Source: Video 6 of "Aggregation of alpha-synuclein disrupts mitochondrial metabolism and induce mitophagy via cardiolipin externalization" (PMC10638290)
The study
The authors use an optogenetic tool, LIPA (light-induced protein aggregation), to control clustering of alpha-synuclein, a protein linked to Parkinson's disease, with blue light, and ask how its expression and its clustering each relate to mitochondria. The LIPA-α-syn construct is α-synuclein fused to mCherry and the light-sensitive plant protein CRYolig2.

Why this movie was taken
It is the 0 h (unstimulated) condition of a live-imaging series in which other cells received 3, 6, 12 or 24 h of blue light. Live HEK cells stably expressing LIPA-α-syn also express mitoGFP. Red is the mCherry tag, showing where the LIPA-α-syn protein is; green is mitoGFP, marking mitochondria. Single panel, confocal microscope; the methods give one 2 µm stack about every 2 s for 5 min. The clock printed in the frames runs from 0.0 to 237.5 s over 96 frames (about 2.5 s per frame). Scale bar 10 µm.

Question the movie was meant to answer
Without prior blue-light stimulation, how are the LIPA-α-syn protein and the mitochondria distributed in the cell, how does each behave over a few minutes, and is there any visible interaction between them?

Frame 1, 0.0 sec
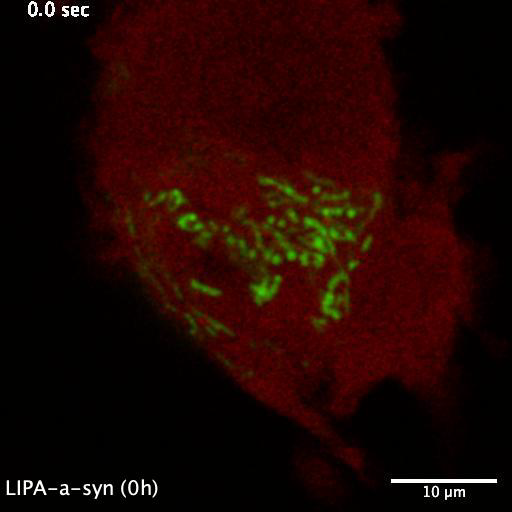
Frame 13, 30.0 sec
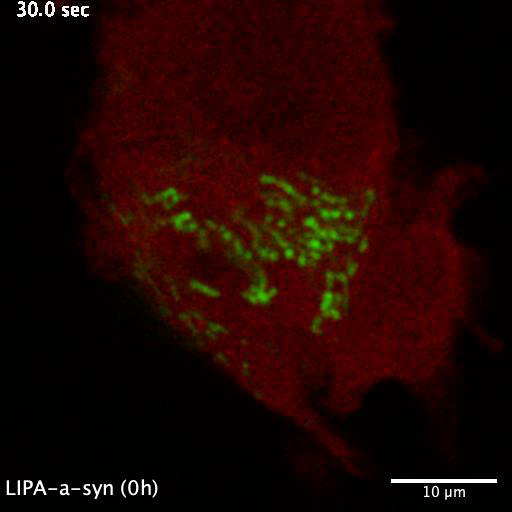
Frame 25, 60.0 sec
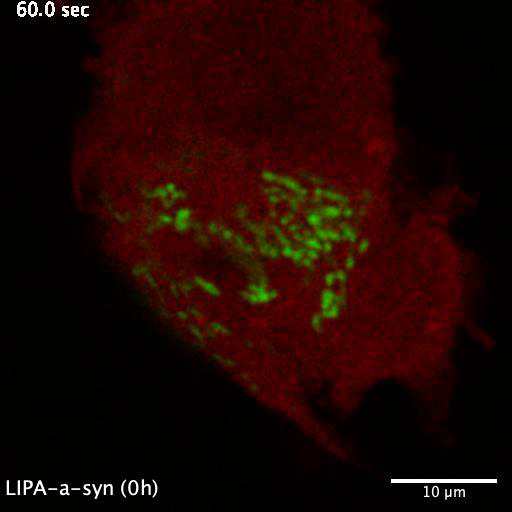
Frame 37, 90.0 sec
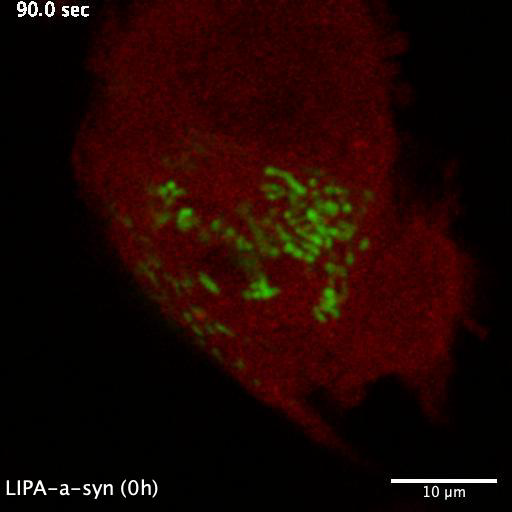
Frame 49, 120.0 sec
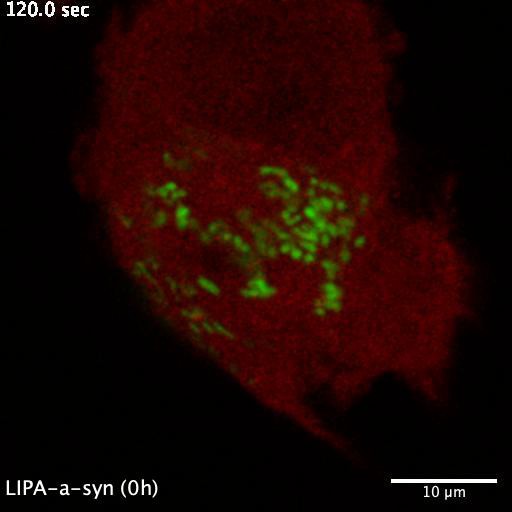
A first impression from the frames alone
Central mitochondria change from rods and tubules to beads and dots within four minutes, with no new LIPA-α-syn clusters. Seen: the cluster starts with many rods and short tubules and ends mostly as dots. Two bodies away from the crowd also round up: the isolated rod becomes shorter and wider, and the lone elongated body facing the lobe becomes a dot. This makes crowding alone an unlikely cause. Known: pearling or rounding on this time scale can follow matrix swelling, calcium entry, membrane tension, depolarisation or light stress. Inference: dispersed LIPA-α-syn may lower resistance to imaging stress, or the mitoGFP excitation may drive CRYolig2 into oligomers too small to see. The 0 h condition would then change while it is being recorded. The isolated rod also swings in orientation as it shortens, so tilt may explain part of its change.

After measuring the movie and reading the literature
Mitochondria shorten and round up during recording
In one cell filmed as the "no light" control, all five rod-shaped mitochondria that could be followed became shorter over about two to four minutes, although the α-synuclein protein formed no new visible clumps.

The cause could not be tested: there is one 0 h LIPA-α-syn cell and no potential, calcium, ROS, laser-dose or 3D record. What follows on cause is inference.

The shape change itself is there. The isolated rod shortens from 3.2 to 1.5 µm and widens from 0.65 to 0.80 µm; the lone body by the lobe goes from aspect ratio 2.06 to 1.11 (images). Tracking without hand-picking followed five elongated bodies and all five shortened, against 2 of 5 in LIPA-α-syn 3 h and 2 of 6 in LIPA-Empty 3 h. The matched LIPA-Empty 0 h cell gave only one trackable body and is judged by eye, where tubules persist.

Several measures do not help the finding. Only three of the five widen, one barely. A LIPA-Empty 3 h rod also shortens by 38%. In the main cluster, blobness is flat, coherence hardly moves, and LIPA-Empty 3 h coherence falls too. Some tubules persist to the end. "Many rods to mostly dots" should therefore be narrowed to "the isolated rods shorten, and some round up".

Bleaching, saturation and splicing are not the cause. Tilt and defocus remain possible contributors: the rod swings, sharpness falls 18% and fitted signal falls 29%. I still favour real shortening, because the angle returns while length does not, and width rises. Red protein stays dispersed: puncta contrast is 1.38 throughout, against 2.0 or more where clusters are visible.

The cell shrinks by 8% and blebs, so acute stress is my best guess, at about 0.55. Uncoupled mitochondria shorten in the same way within minutes, without fission, and laser scanning can reshape mitochondria. But LIPA-Empty 0 h lost more green signal and kept tubules, so light alone is not shown to do it.

The reader's two α-syn ideas remain untested. Accidental CRYolig2 activation is possible in principle, but no clustering appears and HeLa cells after two minutes keep tubules. Sensitisation rests on one cell against one, and one paper reports protection by α-syn.

The parts of the source paper I read do not describe this change; Fig 1 plots no contacts at 0 h and Fig 5B shows unchanged population shape in unstimulated cells. The modest lesson is that this one baseline recording is not static. A far-red mitochondrial marker, a potential dye and light-insensitive CRYolig2, in many cells, would separate the causes.

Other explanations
1. Tilt, bending or focus drift as main cause, 0.2. For: the rod swings (fit angle 21 to 43 to 17 degrees), sharpness falls 18%, 2/5 bodies do not widen, fitted signal falls 29%. Against: length falls one way while the in-plane angle returns; rod width +23% and peak only about +20%; 5/5 bodies all shorten. Raw 3D stacks are needed and not available.
2. GFP excitation (wavelength inferred) drives small CRYolig2/α-syn oligomers that act on mitochondria, 0.07. For: 488 nm confocal pulses made inclusions within seconds in the tool's first paper. Against: flat red puncta contrast on a measure that detects clusters elsewhere; HeLa LIPA-α-syn after 2 min keeps tubules by eye. Oligomers below resolution untested.
3. Dispersed α-syn lowers resistance to stress, 0.08. For: no rounding by eye in the LIPA-Empty 0 h cell. Against: one cell against one; LIPA-α-syn 3 h shows 2/5 shortening, though laser settings are unknown and its mitochondria start short; a study reports α-syn prevents spherical mitochondria under oxidative stress.
4. Ordinary movement, fission and fusion, 0.1. For: 2/6 bodies shorten in LIPA-Empty 3 h, one by 38%; one main track (2.06 to 1.05 µm) could include a split. Against: isolated rod shortens with no visible division.

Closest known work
Nearest: PMC5762872 (passages opened). Uncoupled mitochondria in MEF and HeLa shorten to globules within minutes without fission. Same shape course; differs in using an uncoupler and in ring forms. Left as new here: only that a similar shortening occurs in one unstimulated HEK LIPA-α-syn cell during imaging.
PMC11853634 (passages opened): laser excitation of red dyes makes pearl-necklace mitochondria in seconds; described as fibroblast-specific, with a different label and form.
PMC8936469 (passages opened): LIPA tool; 488 nm confocal light makes aggregates in seconds in HEK-293T; no such rounding in the passages read.
PMC5320486 (passages opened; abstract, a check-30 search set): oxidative stress gives Drp1-dependent spherical mitochondria, and α-syn prevents them.
PMC3338674 (abstract only): α-syn overexpression changes mitochondrial morphology.
PMC13627768 (abstract only): review of pearling.

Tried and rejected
Whole-image blobness and coherence: unchanged or non-specific. Bleaching, saturation and splicing as causes: not supported. mitoGFP leak: none detected. New red clusters: none on a measure that detects them in the 3 h movie. Bleaching as a dose measure: unusable. Tracking LIPA-Empty 0 h as matched control: failed, only one elongated body could be followed because the network is dense.

